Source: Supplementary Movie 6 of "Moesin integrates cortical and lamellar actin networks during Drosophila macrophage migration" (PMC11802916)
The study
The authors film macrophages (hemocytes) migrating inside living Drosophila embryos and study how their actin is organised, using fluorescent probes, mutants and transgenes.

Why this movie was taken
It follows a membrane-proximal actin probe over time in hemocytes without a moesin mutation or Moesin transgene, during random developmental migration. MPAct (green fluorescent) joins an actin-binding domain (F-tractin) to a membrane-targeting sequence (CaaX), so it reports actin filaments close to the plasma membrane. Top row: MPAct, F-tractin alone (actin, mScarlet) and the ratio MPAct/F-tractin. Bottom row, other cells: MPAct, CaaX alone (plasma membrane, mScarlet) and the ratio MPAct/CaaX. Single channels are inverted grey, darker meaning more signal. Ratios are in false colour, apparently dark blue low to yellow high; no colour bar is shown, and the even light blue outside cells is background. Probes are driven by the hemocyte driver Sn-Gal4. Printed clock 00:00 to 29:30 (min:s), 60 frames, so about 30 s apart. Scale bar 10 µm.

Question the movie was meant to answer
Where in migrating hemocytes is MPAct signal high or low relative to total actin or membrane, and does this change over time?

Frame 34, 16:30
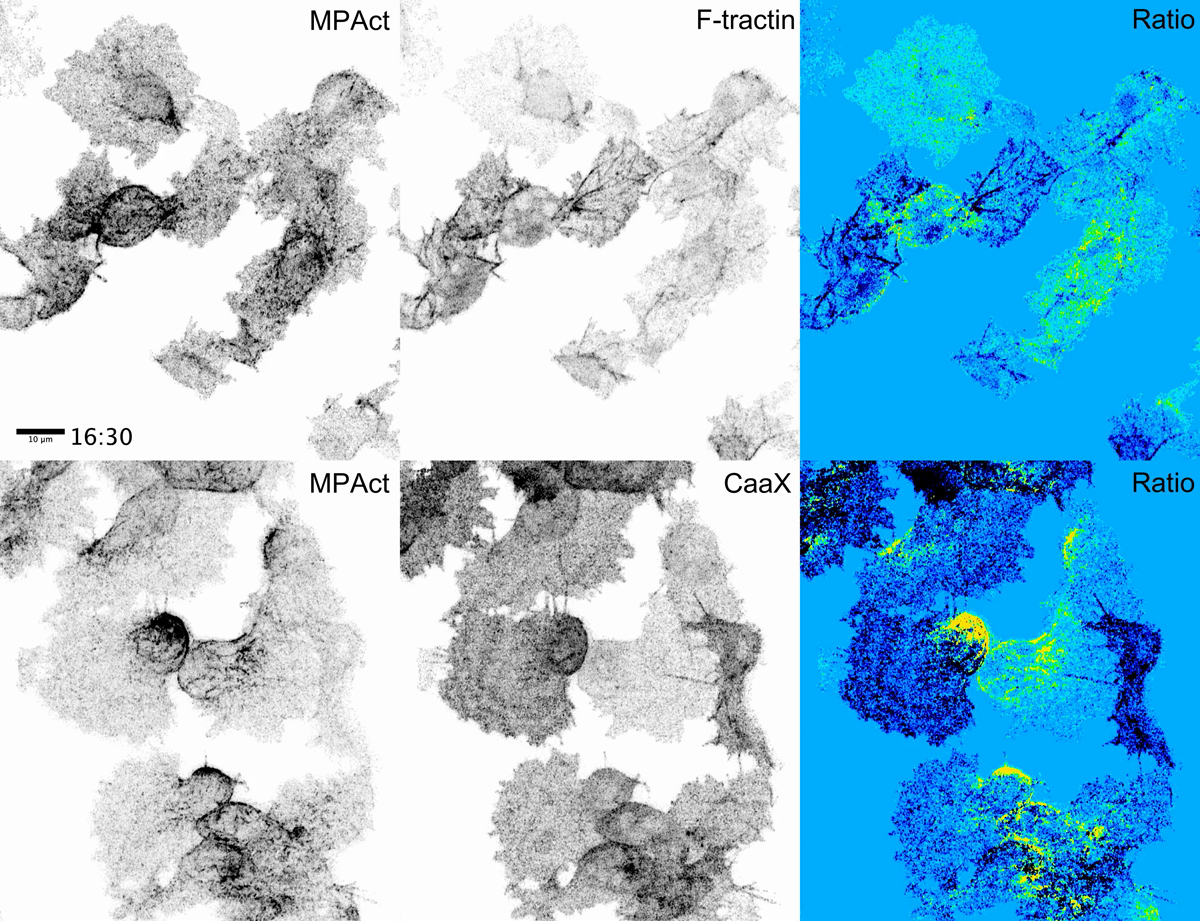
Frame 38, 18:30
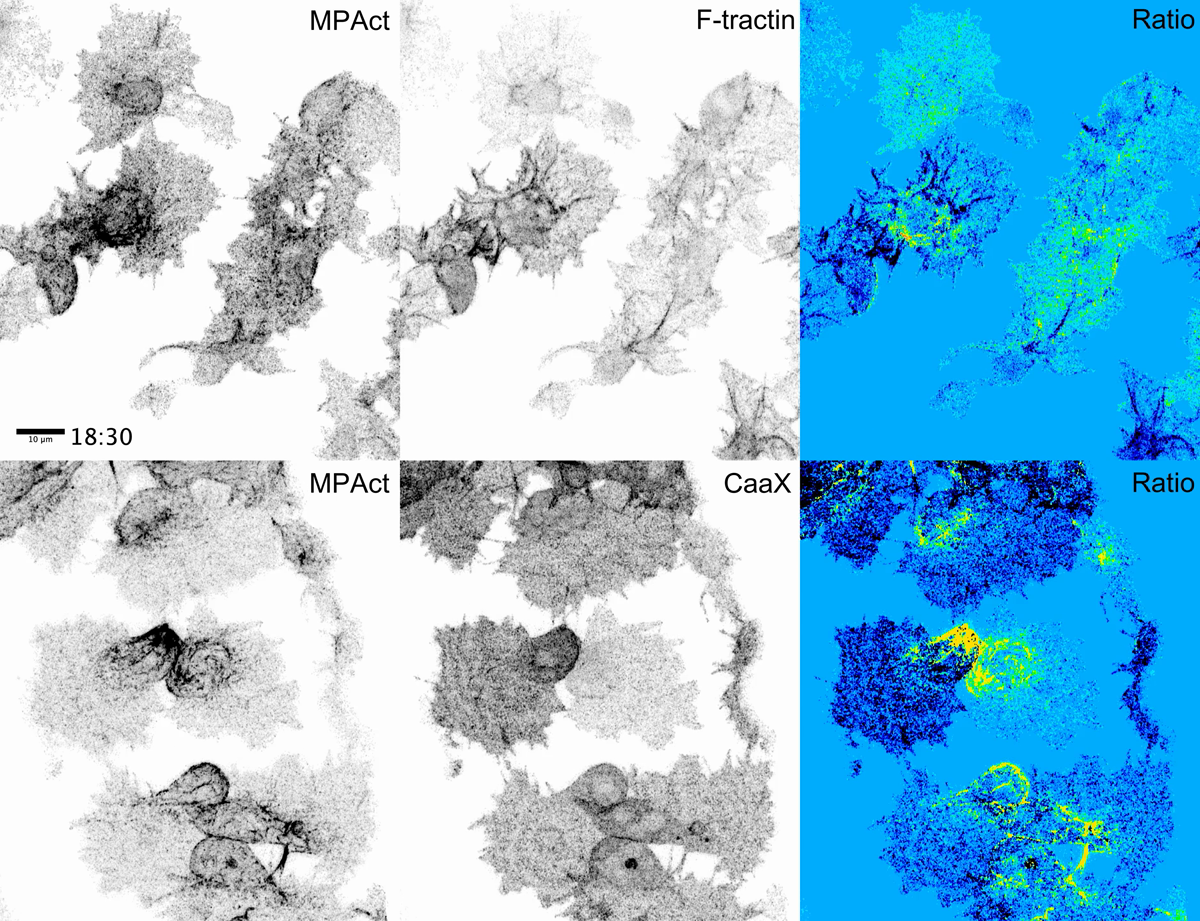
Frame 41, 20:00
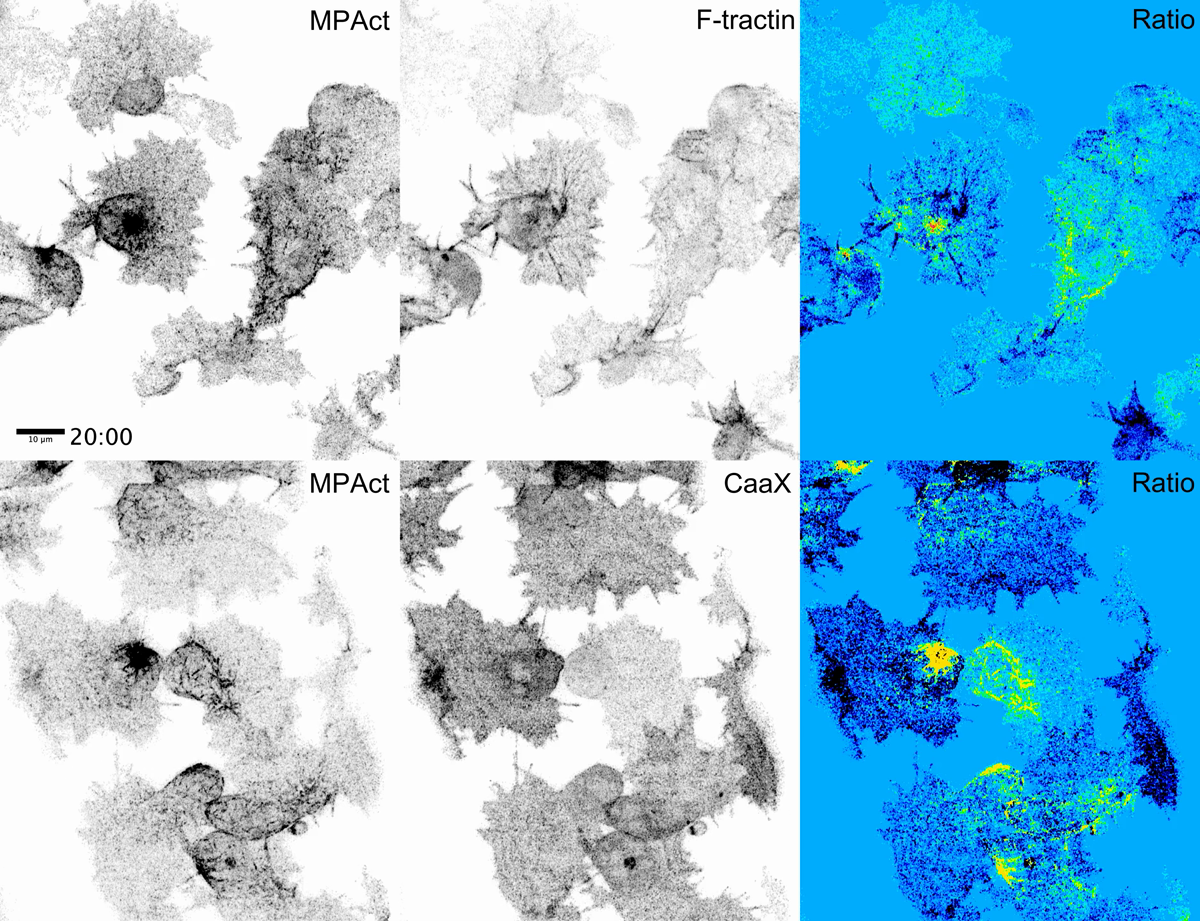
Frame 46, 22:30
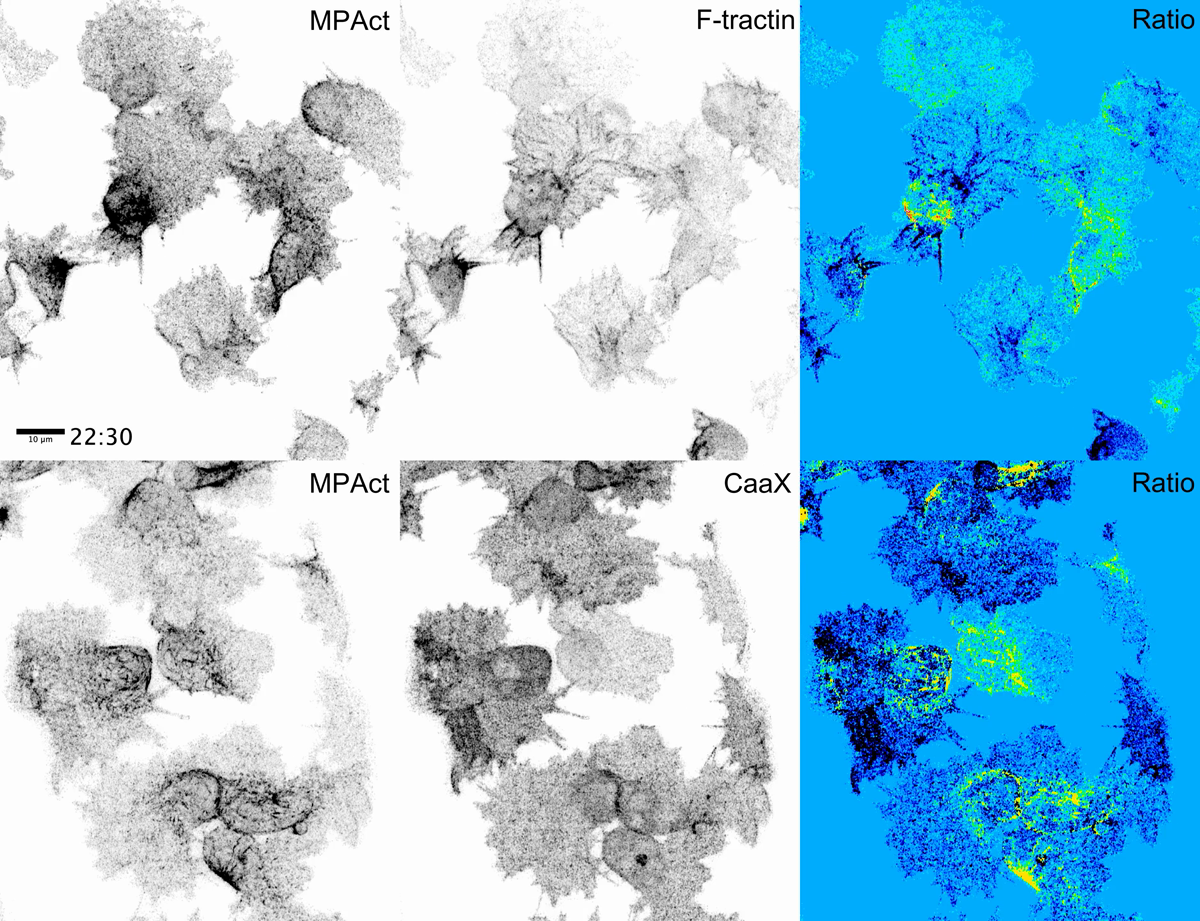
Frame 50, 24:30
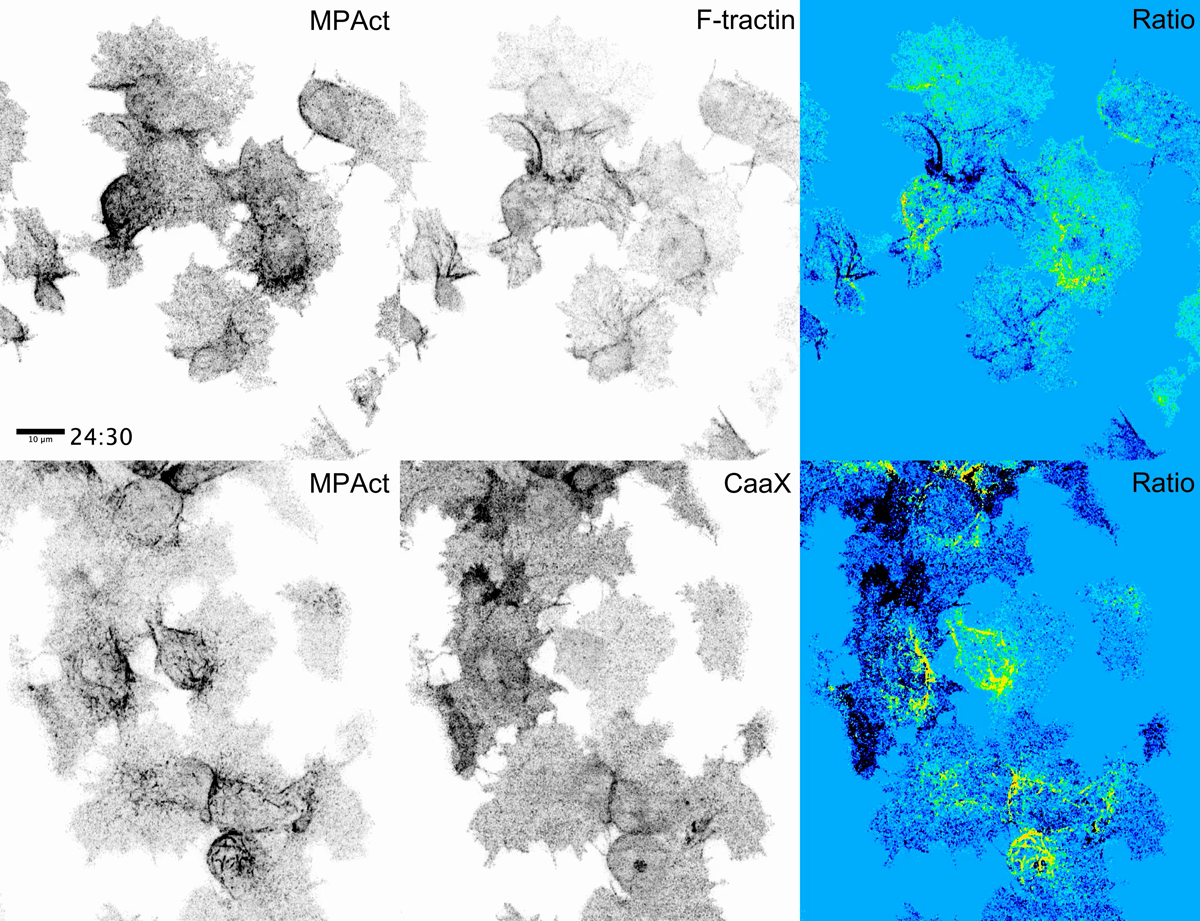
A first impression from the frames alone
Body cortex condenses into MPAct foci and asters that reopen within about a minute. Seen in frames: rings and arcs of MPAct collapse into caps, spots or asters (16:00-16:30, 20:00, 23:00-24:00, 26:00-29:30), then open again. CaaX shows no matching rise in the lower row, and F-tractin rises much less at 20:00 in the upper row. Bunched membrane or a general actin increase therefore does not readily explain them. Established knowledge: pulsed actomyosin foci occur in other cell cortices. Inference: contractile flow on the body of a migrating macrophage, or else a local rise in membrane attachment or polymerisation. A membrane-anchored actin binder could also cluster avidly on dense filaments.

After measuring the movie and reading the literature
Actin pulses on the bodies of crawling macrophages
On the rounded bodies of two crawling fly macrophages measured here, actin lying under the membrane gathered into bright caps or stars and in some cases spread out again within a minute, a pulsing signal that the authors already point out.

What drives these pulses is untested here: no movie shows myosin during one, and flow was measured in one star without an off-star control.

Fly macrophages crawl with a flat lamella while carrying a rounded body wrapped in membrane-linked actin. The first reader saw that body actin gather into spots, caps and stars and open again. I measured six such foci in two lower-row cells. MPAct rose 1.9- to 2.6-fold in six of six, while the membrane probe CaaX at the same spot changed by -17% to +21% (pictures). In the bottom cell MPAct went 88, 122, 227, 139 over frames 47-50 with CaaX at 96-99, then 93. Gathered membrane is therefore not the main cause, although CaaX contrast against its surround did rise in all four left-cell events.

The description needs trimming. Two of five testable foci reopened within about a minute; the others lasted longer or rose again. Similar foci occur at frames 13 and 25-27. The upper-row claim fails: F-tractin rose as much as MPAct and the spot was 93% clipped. Lower-row frames 42 and 43 are one image, and all six foci partly saturate the display.

Movie 10, filmed every 10 s with active Moesin (MoesinTD) and a separate actin label, gives the best look at mechanism. One body grows a star over frames 22-26 that dissolves by about frame 30, in both channels, so it is not just a quirk of MPAct. Actin flow points inward while the star grows and turns nil or outward as it dissolves; synthetic controls behave as expected. But inward flow was present before the star, near nil at its onset, weaker in MoesinTD without a clear reversal, and the total signal rose without emptying the surround. Recruitment or assembly takes part, and contraction is only a likely partner.

Myosin is inferred. Supplementary Fig. 3 stills place it on this cortex, and the authors told reviewers that it is extremely dynamic there, without showing the data. Arp2/3-driven stars, reported in HeLa cells (PMC5316839, abstract), remain a strong rival.

The paper already has the main finding. The legend of this movie points to the 'pulsatile MPAct signal surrounding the cell body', and that of Movie 10 to pulsatile cortex dynamics. Fig. 1 shows stills only. Cortical asters lasting minutes are known in other cells (PMC6171965). What is left is modest: counts, durations, the membrane comparison, and one star with tentative inflow.

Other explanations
1. Bunched or folded membrane. For: CaaX contrast rises in 4 of 6 events, all in the left cell. Against: absolute CaaX at the spot rises at most 21%, is flat or lower in the 2 bottom-cell events, and stays at 143 at frame 50 after MPAct is back to 106. About 5% as sole cause; part of the left-cell signal is possible.
2. Avid clustering of the membrane-anchored probe. Against as sole cause: a different actin label shows a like star (1 star, Movie 10). May amplify MPAct. About 5-10%.
3. Polymerisation or recruitment in place, such as an Arp2/3 star. For: totals rise, surround does not empty, little inflow at onset. Against: inward then nil or outward actin flow in 1 star. About 35%.
4. Rotation, focus or neighbour contact: a cap turning into view in a projection. Bodies move and deform between 30 s frames, and left-cell caps often face the right neighbour (impression, not counted). About 10%.
5. Clipping or repeated frames: exaggerate shape and duplicate frame 42=43, but do not create the rise.

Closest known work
Nearest: PMC11802916 (source, opened): same cells, probe and pulsing, in two movie legends. Left over: counts and durations, comparison with CaaX at the same spot, the star form, and tentative inflow in 1 star.
PMC6171965 (opened in passages): actin asters in cell cortices form and last a few minutes, with myosin II enriched in the core and lagging; same form and timescale, not macrophages.
PMC5354522 (opened in passages): C. elegans zygote myosin and active RhoA pulses with about 30 s period; mechanism tested there, not here.
PMC5316839 (abstract only): HeLa actin stars and asters driven mainly by Arp2/3, not myosin; the main rival mechanism.
PMC7132776 (abstract only): pulsatile apical actomyosin in migrating Drosophila larval epithelial cells.

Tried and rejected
Tracked-disc peak/mean failed for the right cell, because the disc took in the neighbour's CaaX-bright body, and for the upper cell, because of clipping; fixed spots were used instead. Pure condensation (surround emptying as the focus fills) was not upheld in Movie 10. Inward flow was not tried in the main movie, where 3 of 6 foci form largely in one 30 s step. No periodicity claimed. My earlier wording that minute-scale reopening held at frames 48-50 only is corrected to 2 of 5 events. Searches of titles and abstracts found no other hemocyte report; this is a limited search.

